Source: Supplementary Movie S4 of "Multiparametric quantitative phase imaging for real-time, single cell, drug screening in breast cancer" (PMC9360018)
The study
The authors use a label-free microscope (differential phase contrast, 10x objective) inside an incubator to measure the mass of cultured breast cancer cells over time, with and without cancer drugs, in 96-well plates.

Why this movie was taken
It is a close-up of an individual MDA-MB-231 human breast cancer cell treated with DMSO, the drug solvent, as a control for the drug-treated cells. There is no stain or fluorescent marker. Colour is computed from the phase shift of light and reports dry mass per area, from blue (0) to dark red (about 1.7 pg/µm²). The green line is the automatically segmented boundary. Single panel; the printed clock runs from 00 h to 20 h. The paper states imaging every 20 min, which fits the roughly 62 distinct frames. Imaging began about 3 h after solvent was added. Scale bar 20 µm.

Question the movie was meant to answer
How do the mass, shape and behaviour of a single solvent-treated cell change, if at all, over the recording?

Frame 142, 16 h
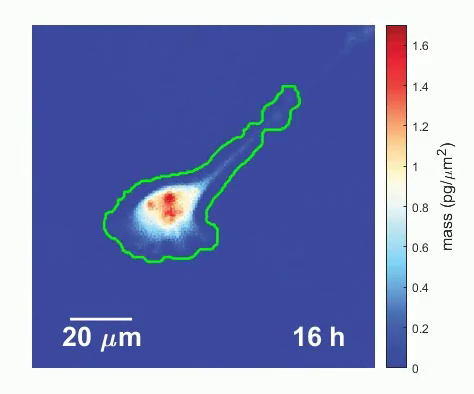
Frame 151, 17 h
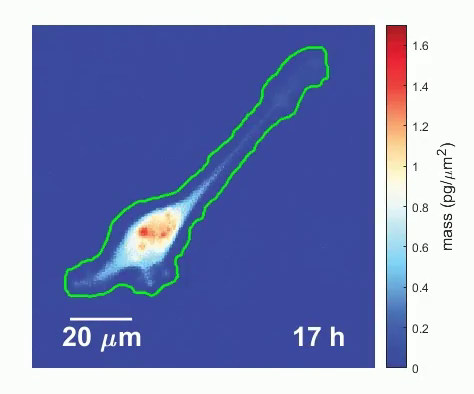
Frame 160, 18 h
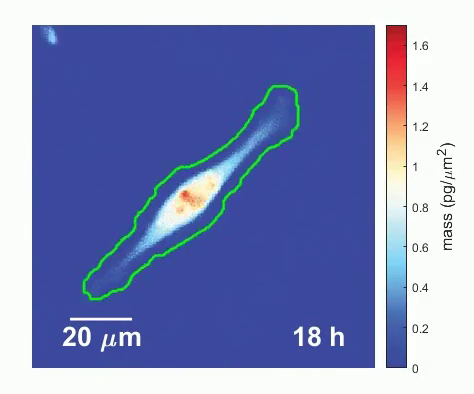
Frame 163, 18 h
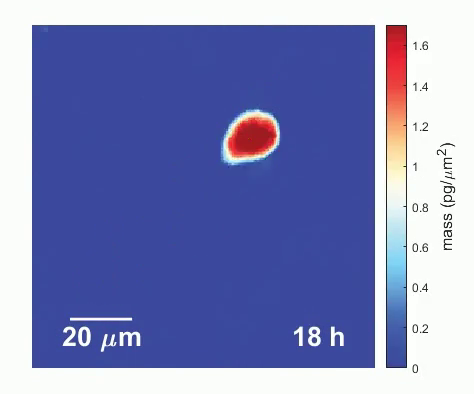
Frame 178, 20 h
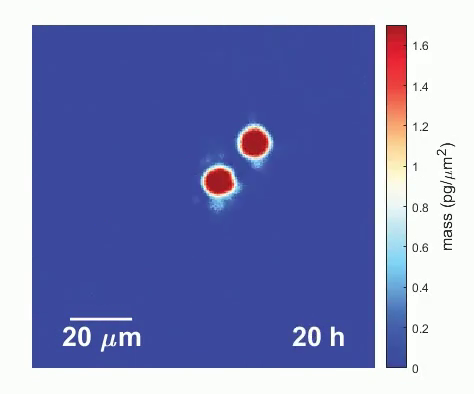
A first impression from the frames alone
One daughter keeps the mother's place while the other appears displaced along the old cell axis. Seen: with the outline lost and the view apparently no longer following the cell, the round mother and the denser daughter occupy almost the same place, within a few micrometres. The other daughter lies about 17-18 µm away on the side of the former body and withdrawn process. A symmetric split would put both daughters about equally far from the mother's centre. Inference: the retained daughter may be held by the long-lived anchor while its sister is pushed or pulled along a retraction fibre or old track. The masses look nearly equal, so this would be an asymmetry of position and adhesion, not of size. This reading depends on the view really being fixed.

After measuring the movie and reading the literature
A dividing cancer cell's daughters separate off-centre
When this one breast cancer cell divided, one daughter first appeared where the round mother had been and the other 17 µm away along the old cell body; it is real, but 9 of 32 divisions in the same field look alike and the cause cannot be told from these images.

What cannot be settled comes first. The movie has no label for adhesions or fibres and one image per 20 minutes, so neither the cause of the daughters' positions nor the order of sliding and splitting can be tested here. The population test of my preferred explanation came out against it.

The observation itself is sound. In Movie S4 one daughter first appears 0.9 µm from the mother's last centre and the other 17 µm away. The same cell is in whole-field Movie S1, where the view drifts at most 0.5 µm per image and the daughters measure 0.8 and 17.2 µm from the mother. Registration recovered a deliberate shift. Daughter masses are close.

The match is brief. The near daughter then drifts 7 µm toward its sister, while the far one keeps its place along the axis but moves sideways; net motions over two hours are about 7 and 5 µm. That weakens the idea of a held daughter in this cell without excluding it. In four other divisions that could be followed, the near daughter moved less in three, which slightly favours the anchor.

In this cell the mother had rounded 27-30 µm from the centre of her former outline, and the pair's midpoint shifted 8.4 µm almost straight back toward it. Both daughters ended along the old axis, one at about the old north-east tip. Return to the mother's footprint fits this cell. It is not shown as a rule: only 10 of 21 other divisions shift toward the footprint centre, and 14 of 20 place the far daughter on the former-body side (p=0.12).

What does hold in this one field is that the midpoint shift is larger along the division axis than across it in 26 of 32 isolated divisions, this cell included (medians 6.8 and 2.1 µm), and exceeds the round mother's usual step of 2.8 µm. Nine of 32 have a daughter within 3 µm of the mother's centre, hardly more than a shuffle predicts (0.28 against 0.22).

The paper uses this movie to show steady growth; none of the figures or passages I viewed concern daughter position. The nearest opened paper, PMC7614879, reports footprint re-occupation along retraction fibres and asymmetric respreading under oncogenic Ras. What remains new is a shift size from one field. I score it low: a real but common appearance, with its cause open. Imaging each minute with labelled adhesions would decide it.

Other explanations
(1) The whole mother slid along the axis, then split symmetrically within the unsampled 20 min (about 20%). Not excluded. Against: she moved only about 0.5 µm in the previous 20 min.
(2) First reader's anchor: D1 held, D2 pushed or pulled (about 15%). For: D1 within 1 µm of the mother at first separation; in other S1 divisions with a near daughter, the near one moved less than the far one afterwards in 3 of 4 that could be followed for ≥2 images, this cell being the exception. Those tracks are short and identities uncertain. Against: here D1 drifts 7 µm towards D2, slightly more than D2 moves; the share of daughters ≤3 µm from the mother is 0.28 against 0.22 in a shuffle of shifts against spacing, so no distinct retained class is shown.
(3) Tilted division or unequal respreading, D2 touching down first (about 15%). For: D2 flatter at frame 172 (no pixels near the ceiling against 33%). Against: no general density or area difference between near and far daughters (p=0.76 and 0.22, n=32).
(4) Moving crop or drift (<1%): excluded by checks. The remainder is other or unknown causes.

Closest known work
Nearest opened: PMC7614879. It says daughters respread along retraction fibres to re-occupy the mother's footprint (citing earlier work), and that oncogenic Ras makes respreading asymmetric (area ratio ≥2 in 37% of divisions versus about 2.5% in controls), resolving in the next interphase. Same: brief asymmetry between similar daughters, return along the old axis. Differs: MCF10A cells; spread area and spindle tilt measured, not displacement from the mother's centre. MDA-MB-231 has KRAS and BRAF mutations (established knowledge).
PMC4872764 (opened): MDA-MB-231 and HT1080 division in 3D; states that the 2D division axis is remembered through retraction fibres; no daughter displacement in passages read.
Openings only: PMC4910015, PMC7521479, PMC4949487.
Left as new: only the size of the along-axis midpoint shift in one field of this line.

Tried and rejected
Moving crop: rejected. Footprint return as a population rule: not supported, 10 of 21 (this cell dropped out of that automatic test because the segmentation split its long body, so it was measured separately). Automatic former-body distance for this cell was 25 µm against 30 µm measured directly, probably for the same reason. Retained daughters as a class: 0.28 against 0.07 in an isotropic null but 0.22 in the shuffle that keeps the axial shift. Far daughter flatter or less dense: no. An earlier draft's claim that the displaced daughter is the anchored one was withdrawn: net motions are 7.2 and 5.1 µm. Limits: 32 of 68 automatic candidates kept by unblinded eye; daughters had to lie within 24 px of the mother.

